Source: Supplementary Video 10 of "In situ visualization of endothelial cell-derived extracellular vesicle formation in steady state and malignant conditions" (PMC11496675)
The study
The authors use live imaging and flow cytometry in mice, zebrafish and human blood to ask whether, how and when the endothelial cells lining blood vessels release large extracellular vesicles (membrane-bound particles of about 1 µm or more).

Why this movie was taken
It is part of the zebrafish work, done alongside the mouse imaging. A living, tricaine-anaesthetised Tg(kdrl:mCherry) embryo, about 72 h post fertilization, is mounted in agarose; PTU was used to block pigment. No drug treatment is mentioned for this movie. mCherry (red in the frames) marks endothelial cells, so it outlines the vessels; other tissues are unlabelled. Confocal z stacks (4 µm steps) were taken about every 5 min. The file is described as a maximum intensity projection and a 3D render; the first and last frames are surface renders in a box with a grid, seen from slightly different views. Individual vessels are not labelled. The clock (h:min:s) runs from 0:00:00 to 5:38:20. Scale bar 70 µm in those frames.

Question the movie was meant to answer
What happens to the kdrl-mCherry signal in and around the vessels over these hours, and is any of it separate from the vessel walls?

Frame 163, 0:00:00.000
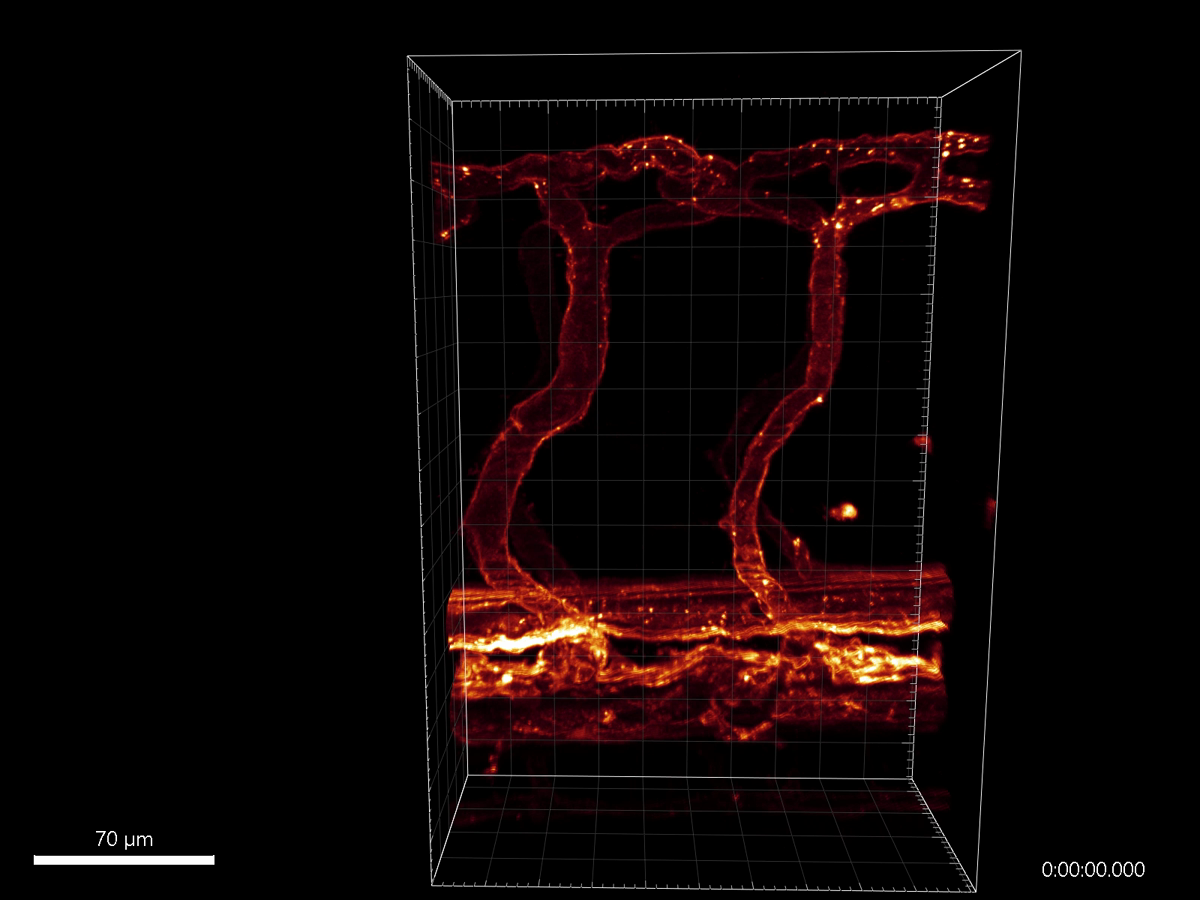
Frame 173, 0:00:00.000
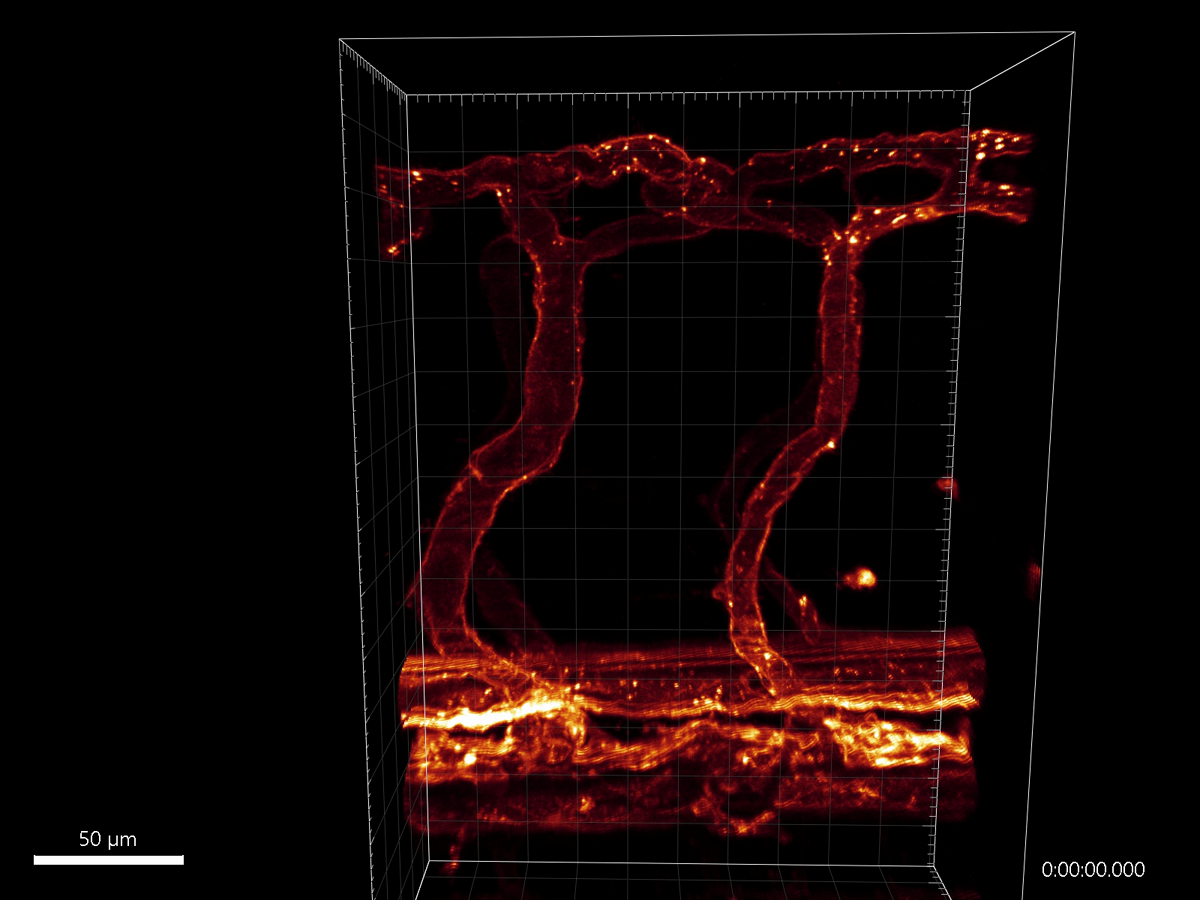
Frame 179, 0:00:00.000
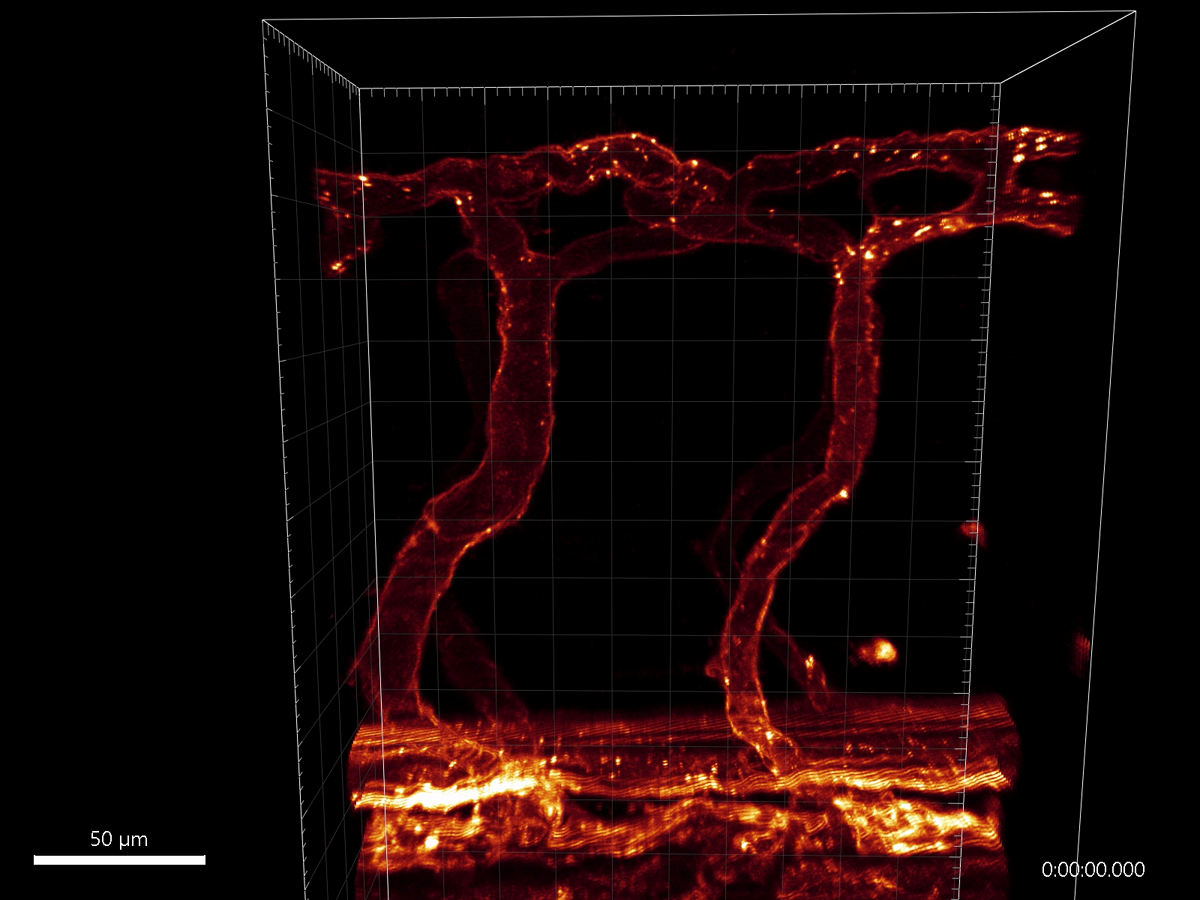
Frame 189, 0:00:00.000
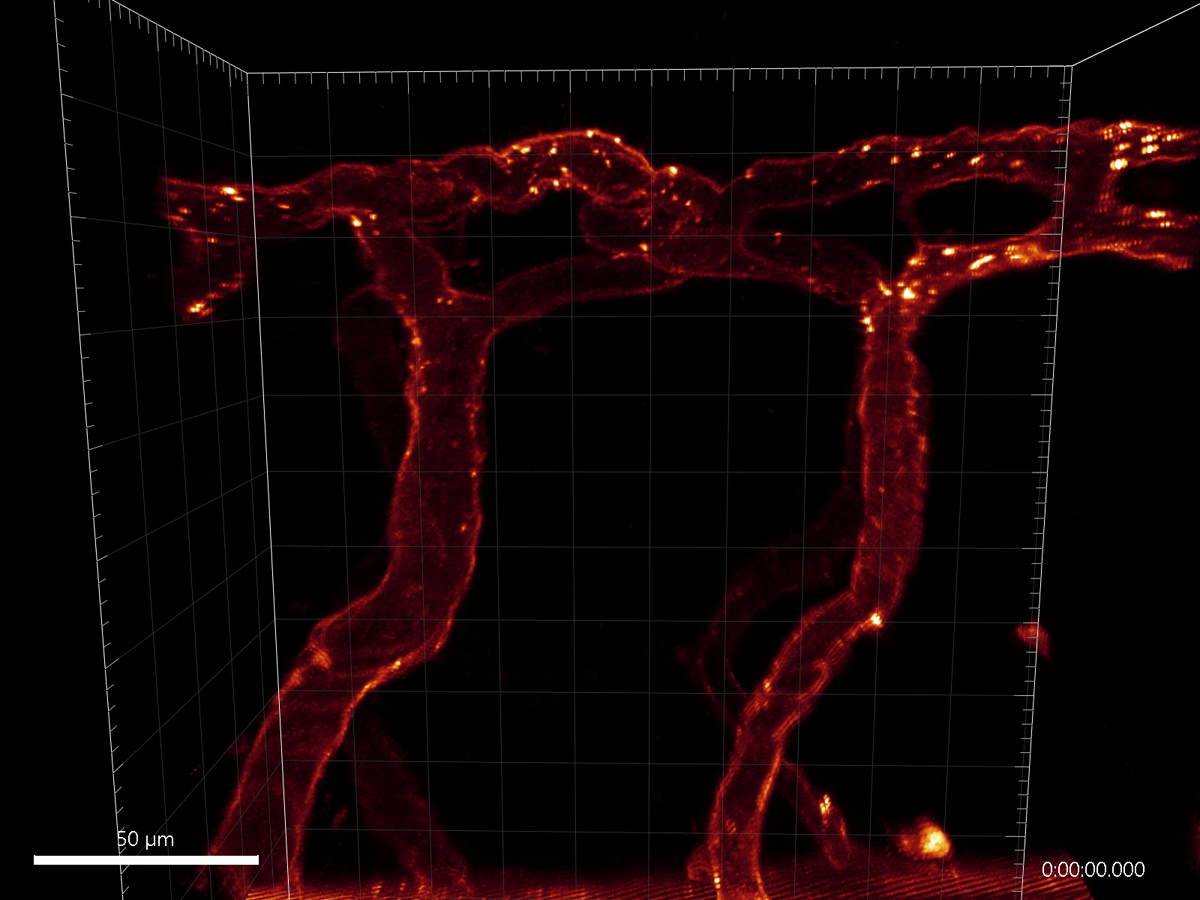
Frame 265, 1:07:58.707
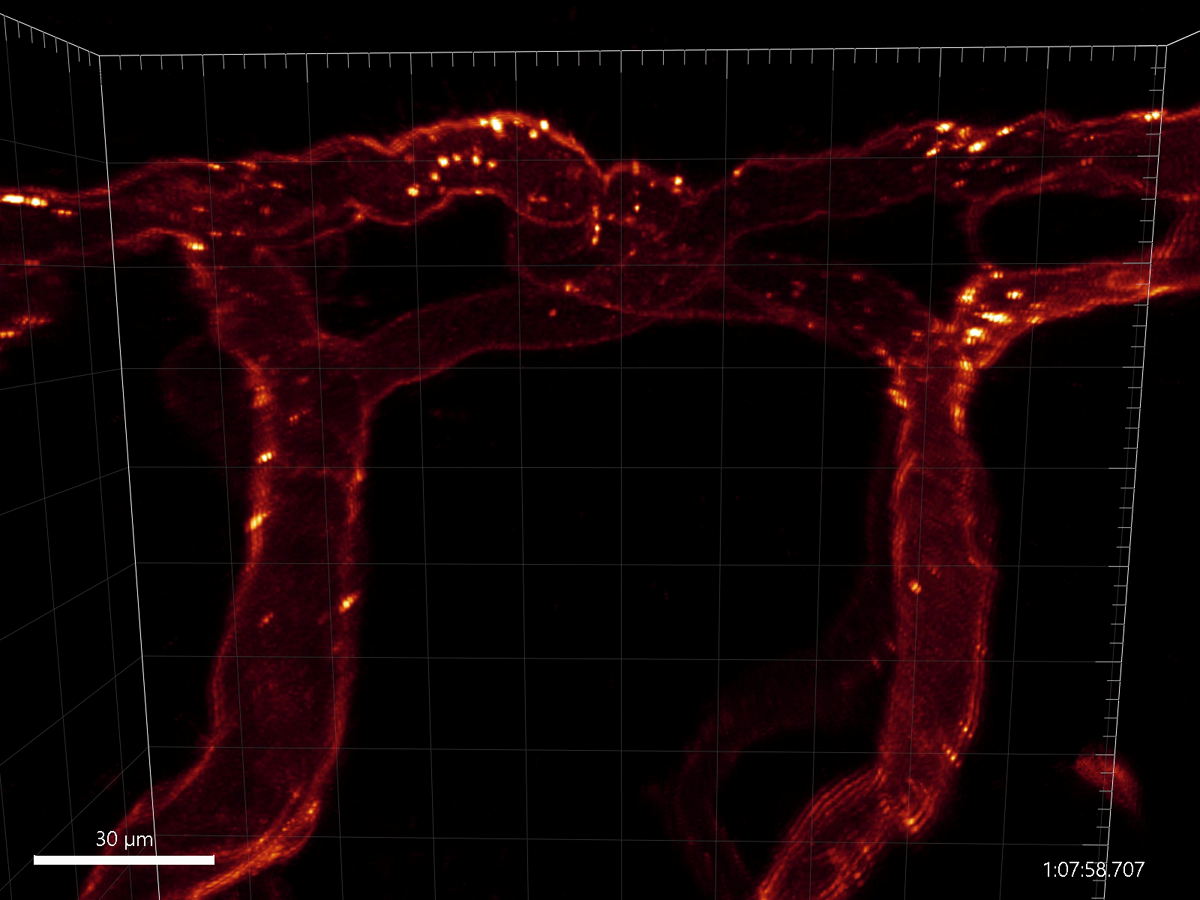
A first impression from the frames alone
A large, very bright mCherry body with no visible wall connection is present at 0:00 and gone when its site is next seen. In the intensity view at 0:00 a body of roughly 7 by 11 µm, with a compact bright core and a dimmer lobe, lies outside every visible vessel wall. It outshines most of the endothelium. Its site leaves the view during the close-ups and is empty from about 5:05. This is the best candidate in the movie for large endothelial material separate from a vessel. Its brightness and two-part shape fit a condensed endothelial fragment or a phagocyte holding engulfed mCherry better than a simple, dim, pinched-off bleb. Its loss could mean migration, engulfment or clearance within five hours, or a move out of the volume. The frames do not show its origin or its fate.

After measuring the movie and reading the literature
One bright red body outside zebrafish trunk vessels
In the first scan of one three-day-old zebrafish with red blood vessels, one bright cell-sized body lies about 20 µm from the nearest vessel wall in projection; its site is empty five hours later, but the body was seen at a single time point at the very edge of the imaged volume, so what it was and where it went cannot be told.

What cannot be tested comes first. This file has one colour, no raw slices, no macrophage or death marker and no second zebrafish movie. What the body is, where it came from and how it was lost are therefore untested. The count is one body in one embryo, seen in one stack of about 68 (my estimate).

What is seen is solid. Frames 162-192 all show the stack at 0:00:00 from a moving virtual camera. These views give stereo, which puts the body at one consistent 3D point. It is about 11 x 7-8 µm, with a core of about 5 µm and a dimmer lobe, and it outshines nearly all of the upper vessels. In projection it lies about 20 µm from the nearest wall, by eye, with no visible neck. It is far larger than the paper's 2.4 µm vesicles.

Its site returns to view near 5:05 and is empty. I followed the computed position through frames 499-534. It scores zero from frame 507 on; the low values just before come from the aorta's edge entering the window. The body itself scores 567 by the same method. At 5:38 a dim vessel piece scores about 182 and the site 0.

'Gone' must not be read as 'cleared'. The body is centred 5-6 µm behind the front face of the volume, in the first one or two slices. Three of four landmarks moved 4-7 µm towards that face, one moved 5.6 µm away, and the errors are as large as the shifts. A better drift measurement failed. An exit from the volume is neither shown nor excluded.

Two fainter bodies at the right edge fit the bends of the next vessel pair, cut by the volume. The bright body does not fit that. The red surface render omits all three.

The likeliest readings are a phagocyte with swallowed mCherry or a condensed kdrl-positive cell or fragment, together about 55%. This rests on size, shape and published cases, not on a test. Macrophages take up kdrl:mCherry vesicles at this age, and microglia clear dying brain endothelium. Autofluorescence and a living isolated cell remain open. The body's depth matches the near vessel bends, which I infer are deep rather than in skin. The paper's fish text and Fig. 2 deal with vesicles inside vessels; Fig. 3 is mouse and Supplementary Fig. 7 is flow gating. It is one unidentified body, probably of a known kind, of low interest without the raw stacks and a macrophage marker.

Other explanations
(1) Autofluorescent pigment cell or debris, about 22%. For: single channel, no wild-type sibling imaged here. Against: depth matches the near vessel bends, which I infer are deep beside the notochord, not skin; PTU was used, but it blocks melanin only (established knowledge). Test cannot be run.

(2) Living isolated kdrl-positive cell (venous or lymphatic sprout cell, or blood-lineage cell), about 18%. For: right level and cell size; lymphatic precursors lie in the horizontal myoseptum at 48 hpf (abstract). Against: compact and brighter than most wall; PMC9042226 separates lymphatics (lyve only) from veins (lyve and kdrl).

(3) Cut-off neighbouring vessel, about 2%. This fits the two other right-edge pieces (x 192-198 µm) but not the bright body, about 41 µm inside the edge piece at t0 and with no end counterpart.

(4) Rendering, noise or splice artefact, about 1%: it obeys one 3D position across five camera views.

(5) Newly pinched vesicle from the adjacent wall, about 2%: size, gap and brightness are against it.

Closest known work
Nearest: PMC8384253 (opened): Tg(kdrl:mCherry-CAAX) larvae at 3 dpf, endothelial EVs in flow and mCherry inside mpeg1+ macrophages. Same kind of reporter and age; differs in intravascular macrophages, a second colour and small EVs.

PMC6031709 (opened): apoptotic endothelial cells of the 3-3.5 dpf brain engulfed by microglia. Differs in tissue; origin and phagocyte are seen there.

PMC9042226 (opened): lymphatic cells at the horizontal myoseptum; bears on rival 2.

PMC3795766 (abstract only): vessel pruning in the eye.

PMC11496675, the source (opened): extravascular EVs and uptake in mouse.

LEFT AS NEW: only that one large extravascular kdrl-mCherry body is visible, unremarked, in the trunk of one fish.

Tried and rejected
Point-cloud registration of t0 to the end, to measure z drift, failed: end reprojection 1.8 px, alignment residuals about 11-36 µm. Only the conflicting hand landmarks remain. The near edge vessel outline gave an impossible depth at t0 (-12.8 µm), as did an earlier contour point (1.19 box depths), so moving contours were not trusted. A speckled patch near the site at frames 497-504 was checked as a possible remnant: it lies on the aorta edge, below the marked site. A skin pigment cell was my first idea; the depth match to the vessel bends made it less likely, not excluded.

